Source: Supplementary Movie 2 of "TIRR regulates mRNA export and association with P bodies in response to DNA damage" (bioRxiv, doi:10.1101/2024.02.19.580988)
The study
The authors ask what TIRR, an RNA-binding protein that also binds the repair factor 53BP1, does with RNA in human cells after DNA damage, and where in the cell it is found.

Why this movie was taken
It is one of three live-cell movies comparing undamaged cells, damaged cells, and damaged cells given leptomycin B, an inhibitor of the export receptor XPO1. From the caption number and text, this is the damaged condition without inhibitor; no label in the frames confirms it. U2OS cells carry PAGFP-TIRR (green; brightens strongly once activated by a violet laser, given as 405 or 413 nm) and mCherry-LaminB1 (red; marks the nuclear borders). Cells received ionising radiation, went straight to a spinning disc confocal, and were activated at a single point within a nucleus. Images were taken every 4 s for 2 min; the file has 32 frames in a single two-colour view. No clock or scale bar is visible; the exact activation frame is not stated.

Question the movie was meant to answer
In irradiated cells, how is the green TIRR signal distributed between nucleus and cytoplasm after activation, and does that change over time?

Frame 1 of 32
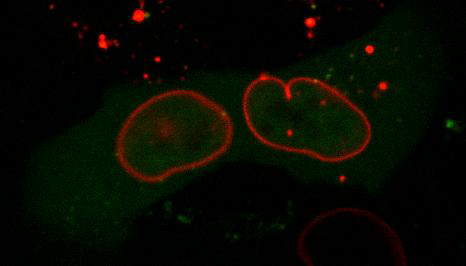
These are human U2OS cells carrying TIRR fused to photoactivatable GFP, with LaminB1 marking the lamina that lines the nuclear envelope. TIRR is known to bind 53BP1 and cover the surface 53BP1 uses to recognise chromatin at DNA breaks; it also binds RNA. Any exchange with the cytoplasm has to pass through nuclear pores. The fusion is about 50 kDa, and TIRR can dimerise, so free diffusion should be slow, whereas export by a receptor such as XPO1 could be faster. Activating TIRR at one point in a nucleus turns that pool into a tracer: it can spread inside, stay there, or appear outside the lamina.

The cells now look unactivated. TIRR gives only a dim signal on both sides of the LaminB1 rims, with no bright source in either nucleus, so this is the baseline for later leakage; unactivated PAGFP and autofluorescence probably both contribute. Two intact nuclei, one with a deep lamina fold, lie in what looks like continuous cytoplasm, either adjoining cells or one binucleate cell. A third nucleus nearby has weak LaminB1 and almost no TIRR signal, so it probably expresses little of the fusion. Radiation damage itself is not visible, since no break marker is present.

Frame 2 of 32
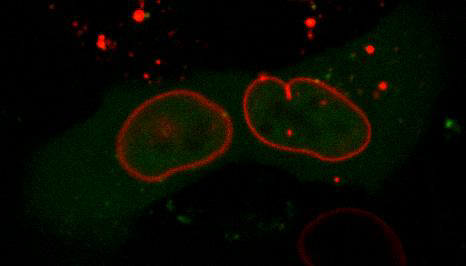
TIRR has not visibly redistributed over these 4 s. Its dim signal is still similar on both sides of the LaminB1 rims, and neither nucleus has a bright source, so activation has probably not yet happened. The steady level gives a second baseline reading: imaging alone is not noticeably converting PAGFP-TIRR, so a later rise outside the lamina would need another source. It does not mean TIRR is immobile, because exchange between two equally dim pools would be invisible.

The nuclei hold their shape, including the deep lamina fold, while several small mCherry-positive bodies outside them shift, most clearly one just below the folded nucleus. Such bodies are probably lysosomes or other endosomal vesicles holding mCherry, which resists acid and degradation, and short steps like these would fit transport along microtubules. Their movement suggests the cells are still metabolically active, but says nothing about TIRR export.

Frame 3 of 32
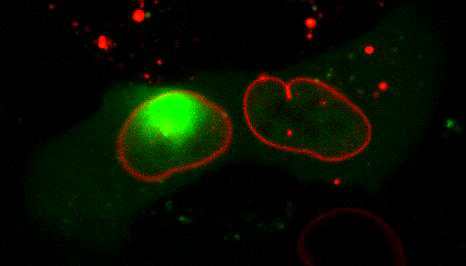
The violet laser has now converted PAGFP-TIRR in one nucleus, creating the tracer pool: TIRR fluoresces intensely in a patch against one side of the lamina, while the folded nucleus stays at baseline. TIRR already grades away from the patch into the nucleoplasm, so some has probably begun to spread, but the far half of the nucleus is still dim. Free GFP would be expected to cross a nucleus within a few seconds at most, so this gradient could fit TIRR slowed by binding to RNA, 53BP1 or other partners. The delay between the pulse and this image is unknown, though, so slow mobility is not established.

The cytoplasm beside the patch has roughly doubled in brightness, out to the cell edge, while more distant cytoplasm has not changed. The glow stops at that edge: neither the space outside nor the neighbouring cytoplasm at a similar distance brightens, so it is TIRR in this cell's cytoplasm rather than blur. It could have left through nearby pores, but the laser also passes through cytoplasm above and below the nucleus and may have converted TIRR there directly. Export should continue for as long as the nuclear pool is full; direct conversion should give one batch that only spreads. The LaminB1 rim remains continuous, giving no sign of rupture.

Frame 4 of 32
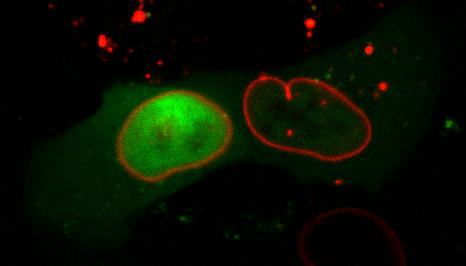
Most of the activated TIRR is mobile within the nucleus: in about 4 s the patch has dispersed and the far half of the nucleoplasm has filled, leaving the activation site still up to about twice as bright as the far side. The earlier steeper gradient therefore probably reflected imaging very soon after, or during, the pulse rather than stable retention. The remaining slope would still fit diffusion slowed by brief binding to RNA, 53BP1 or chromatin, though patch saturation prevents a rate estimate. Two rounded areas hold less TIRR and are probably nucleoli, whose dense contents would take up less of it.

At the lamina, TIRR still drops sharply to a much dimmer cytoplasm, so crossing the envelope is slower than mixing inside. Yet activated TIRR outside has increased: the cytoplasm beside the former patch is brighter than 4 s ago, and the glow now reaches around the nucleus and into the nearer part of the cell body. A batch of directly converted TIRR spreading away from the laser path would do this, especially if some lay above or below the focal plane, and early export through pores could add to it. The glow stops short of the folded nucleus, which remains at baseline with no visible import of activated TIRR.

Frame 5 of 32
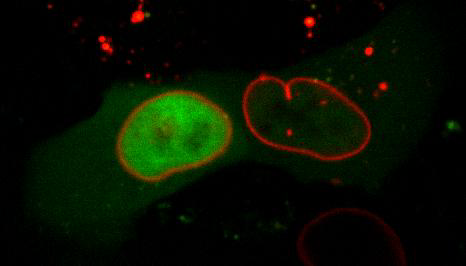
TIRR has nearly finished mixing within the activated nucleus. The former patch dims as the far side brightens, so the excess at the activation site falls from up to twofold to about a quarter, and the patch's fading is mostly redistribution rather than loss from the nucleus. No bright remnant stays where the laser hit, which argues against a large TIRR fraction held there for many seconds; binding to RNA, 53BP1 or chromatin could still be brief and repeated. With the gradient flatter, the two probable nucleoli stand out more clearly as regions of lower TIRR, so this looks like limited access or little binding there rather than slow filling, although they are not empty.

Outside the lamina, activated TIRR spreads through the cytoplasm: the part nearest the former patch dims while the distant cell body brightens, and the total gains a little. That pattern mainly fits an early batch diffusing outward, whatever its source. The brightening stops at a boundary between the two nuclei, so they probably belong to adjoining cells. The folded nucleus stays at baseline, still somewhat brighter than its own cytoplasm. From here, a rise in the whole cytoplasm, not just its far end, would be the sign of continuing export.

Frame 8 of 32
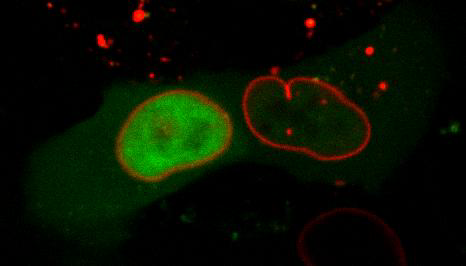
Activated TIRR has settled into a nearly steady distribution inside the nucleus: over about 12 s the last traces of the gradient have levelled, and the nuclear pool does not measurably dim. The cytoplasm is still changing, because TIRR keeps filling the distant cell body while the region near the nucleus holds level. The whole-cytoplasm rise is slowing although the nucleus is still full, which suits an early batch finishing its spread, probably in large part converted directly by the laser, better than steady one-way export; rapid export soon balanced by return is also possible. The cytoplasm beyond the cell boundary and the folded nucleus gain nothing.

Within the nucleoplasm TIRR stays mildly uneven, and the probable nucleoli remain depleted, so continued mixing is not erasing these differences; they probably reflect local crowding or brief binding. No discrete foci appear. In other work TIRR separates from 53BP1 after damage, although some is first found close to breaks (PMC9638026), and irradiated U2OS cells show no TIRR overlapping 53BP1 foci (PMC11618752), so the absence of foci does not argue against damage.

A small mCherry-positive body that lay against the folded nucleus now sits just outside its lamina, probably a moving vesicle rather than a piece of the envelope.

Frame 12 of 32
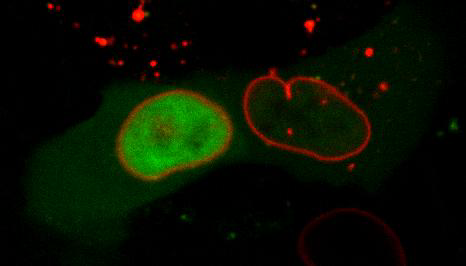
Activated TIRR remains chiefly a nuclear pool over these 16 s: the nucleus stays far brighter than its cytoplasm, and any dimming is too small to separate from frame-to-frame variation. Outside, only the far end of the cell body still brightens slightly, and the cytoplasm as a whole is close to a plateau. With the nucleus still full, this limits continuing net export to a slow leak. It does not show that TIRR never leaves, since exit balanced by return would look the same. The folded nucleus, in what is probably the adjoining cell, gains no visible TIRR.

One TIRR-poor region in the activated nucleus carries a faint LaminB1 haze. I earlier called both regions probable nucleoli, but this one may instead be, or include, a lamina infolding; in other cells such folds often touch nucleoli. Two small LaminB1 spots inside the folded nucleus hold their positions, as cross-sections of infoldings would. By contrast, the mCherry-positive bodies outside the nuclei rearrange every few seconds, and one steps toward the folded nucleus, consistent with continuing vesicle transport.

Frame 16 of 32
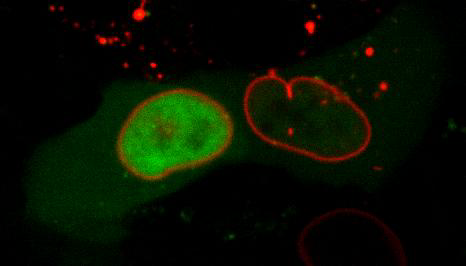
Activated TIRR is still held mainly in the nucleus it started in. Over these 16 s that nucleus may dim very slightly, but no matching rise appears in the cytoplasm and the folded nucleus stays dark, so a slow leak and mild bleaching still cannot be told apart. A slightly TIRR-richer area near the indented side of the lamina persists throughout, as do the TIRR-poor regions. Because the pool is otherwise mixed, this area is probably a local difference in binding, crowding or nuclear thickness.

A faint speck in the GFP channel becomes visible just outside the activated nucleus and stays there. It could be an autofluorescent vesicle moving into focus or a small TIRR-containing body, and alone it is not evidence of export.

Below the folded nucleus, an mCherry-positive body moves outward by about a fifth of the nuclear length, ending as a short streak. This largely one-way travel strengthens the case for motor-driven vesicle transport along microtubules.

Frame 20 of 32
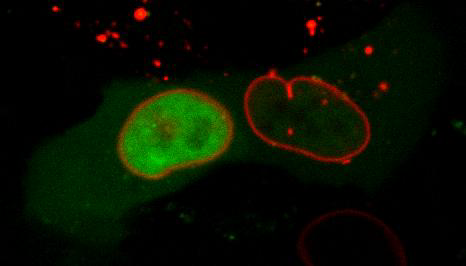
About 68 s after the first activated image, TIRR is still held in the nucleus where it was activated. Over these 16 s the nucleus shows at most slight dimming, with no clear gain in the cytoplasm or the folded nucleus. This tightens the limit on rapid net export, but slow leakage and mild bleaching remain inseparable. The TIRR-poor regions and the richer area by the indented lamina persist. A very faint TIRR speck beside the hazy region recurs at nearly the same place; it could be local enrichment or a vesicle in a lamina fold, and one speck is not evidence of a repair focus.

The mCherry-positive body below the folded nucleus now reverses. It moves inward slowly at first, then covers roughly a seventh of the nuclear length in one 4 s step and ends against the lamina. This corrects my emphasis on one-way travel: back-and-forth runs fit a vesicle switching between kinesin and dynein, probably on microtubules.

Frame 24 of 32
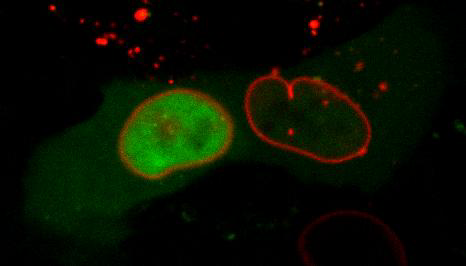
Activated TIRR remains a well-mixed nuclear pool about 84 s after its first bright image. The nucleus is at most slightly dimmer over these 16 s, the cytoplasm shows no clear rise and the folded nucleus stays dark, so any net exit must be slow or hidden by dilution.

The faint speck beside the hazy region now has company: another lies close by and a third near the lamina, all holding their places. Such stability suggests tethered structures, but they seem to carry some mCherry-channel signal too, so autofluorescent vesicles above or below the nucleus, or within folds, are as plausible as TIRR bodies.

The mCherry-positive body that reached the folded nucleus now creeps along its lamina by roughly an eighth of the nuclear length, probably following a perinuclear track. Another approaches the same nucleus for about 8 s, then pauses and stays dimmer, probably slightly out of focus. Vesicle traffic thus continues while TIRR's distribution holds steady.

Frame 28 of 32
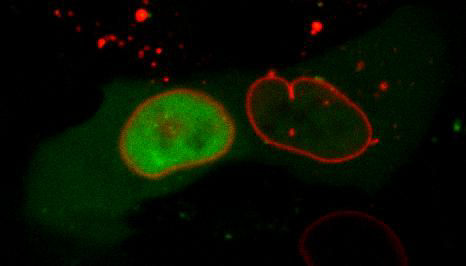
About 100 s after its first bright image, activated TIRR still stays in the nucleus where it was activated. Any dimming over these 16 s is small, with no clear gain in the cytoplasm or folded nucleus, so net exit in this irradiated cell is at most slow, or hidden by dilution and bleaching. The TIRR-poor regions and the richer area by the indented lamina persist, and the small specks keep their places, fitting tethered structures but not identifying them as TIRR bodies.

The mCherry-positive body at the folded nucleus creeps a little farther along the lamina and dims for about 8 s. In the last 4 s a short streak projects outward from the same stretch, probably this vesicle leaving along a microtubule, although a small lamina protrusion is possible. Near the activated nucleus, two bodies come together and then separate; they lie where TIRR signal is absent, so they probably belong to a neighbouring cell and say little about trafficking in this one.

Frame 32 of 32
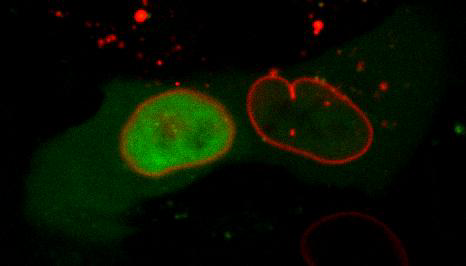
By about 116 s after the first bright image, activated TIRR is still mainly in the nucleus where it was converted, with a smaller, evenly spread share in the same cell's cytoplasm. Over these last 16 s neither that cytoplasm nor the folded nucleus gains signal. The cytoplasmic share, per area about a tenth of the nuclear rise, arrived mostly in the first 20 s, so this irradiated cell shows no strong continuing net export; whether the early share was exported or converted directly by the laser cannot be told. The nucleus is now about a sixth dimmer than at its early plateau, but the cytoplasm has not gained nearly enough to account for that, and the lamina outline has grown broader and smaller, so bleaching and a small focus shift probably explain much of it.

The streak at the folded nucleus separates from the lamina over about 12 s and ends as a dim body beside another just outside, leaving a smooth LaminB1 rim. That favours a departing vesicle over a lamina protrusion. Near the activated nucleus, an mCherry-positive body moves along the lamina for about 8 s, then nearly stops, as stop-and-go transport probably would. Vesicles thus relocate within seconds while TIRR's compartmental distribution holds.

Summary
TIRR inside a U2OS nucleus forms a mobile pool that mixes within seconds, while the nuclear envelope keeps most of it in. At 0–4 s, unactivated PAGFP-TIRR was dim, and somewhat stronger in the nuclei than in the cytoplasm. By 8 s, TIRR had been activated in one nucleus as an intense patch against the lamina, and cytoplasm beside the patch had roughly doubled in brightness. By 12 s TIRR had filled the nucleoplasm, and by about 16–28 s the gradient had levelled, so most of it was not held where the laser hit. Brief binding to RNA, 53BP1 or chromatin could still have slowed it. Over the same period activated TIRR spread through the cytoplasm of that cell, from beside the patch to the far end, reaching per area about a tenth of the nuclear rise, then nearly stopped increasing. From then until 124 s the nucleus stayed far brighter, with two TIRR-poor regions, and dimmed by about a sixth. The adjoining cell, with the folded nucleus, gained nothing. Meanwhile small mCherry-positive bodies, probably vesicles, moved, reversed and paused within seconds.

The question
Activated TIRR is mainly nuclear from 8 s to 124 s (frames 3–32), but the cytoplasm of the same cell also rises. About nine tenths of that rise is present by 28 s (frame 8); afterwards the far cytoplasm fills slightly while the near cytoplasm stays level. The early rise is real, not blur, because it stops at the cell edge and at the neighbouring cell. Its source is open: fast export, or cytoplasmic TIRR converted by the laser on its way through. It slows while the nucleus is still full, which suits direct conversion, or exit soon balanced by return, better than steady one-way export. The later nuclear dimming is much larger than the late cytoplasmic gain, and the lamina outline broadens and shrinks, so bleaching and a focus shift probably contribute. This movie alone cannot assign the rise to damage or XPO1. In the companion movies, the cell taken from the numbering to be undamaged rises more slowly, to a similar share by the end, and the inhibitor-treated cell also shows an early rise of similar relative size. These are single cells of different shape and display scaling, so many cells and a measured conversion control are needed.

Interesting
First, TIRR is depleted from two nuclear regions before activation as well as after mixing, probably nucleoli; one contains a LaminB1 haze, so a lamina fold may contribute. This could mean TIRR binds little there or is excluded by dense contents. I am fairly sure of the depletion, less of its cause. A nucleolar marker, z-stacks and an RNA-binding mutant would test it.

Second, before activation both nuclei are about one and a half times as bright as their cytoplasm. Other work reports TIRR mostly cytoplasmic in irradiated U2OS cells (PMC11618752), so relocation may not yet have happened so soon after irradiation, or the fusion or autofluorescence may differ. The difference is clear, its meaning uncertain. Following whole cells for hours after irradiation, with an untransfected control, would tell.

Third, a small mCherry-positive body on the folded nucleus, near its cleft, lies flat on the lamina until 20 s, stands off it at 24–32 s, then settles back as a bump that lasts to 124 s. The lamina beneath stays smooth while it is away, so a vesicle that docks again is more likely than an envelope protrusion; my confidence is moderate. A nuclear membrane marker and LysoTracker would distinguish them.

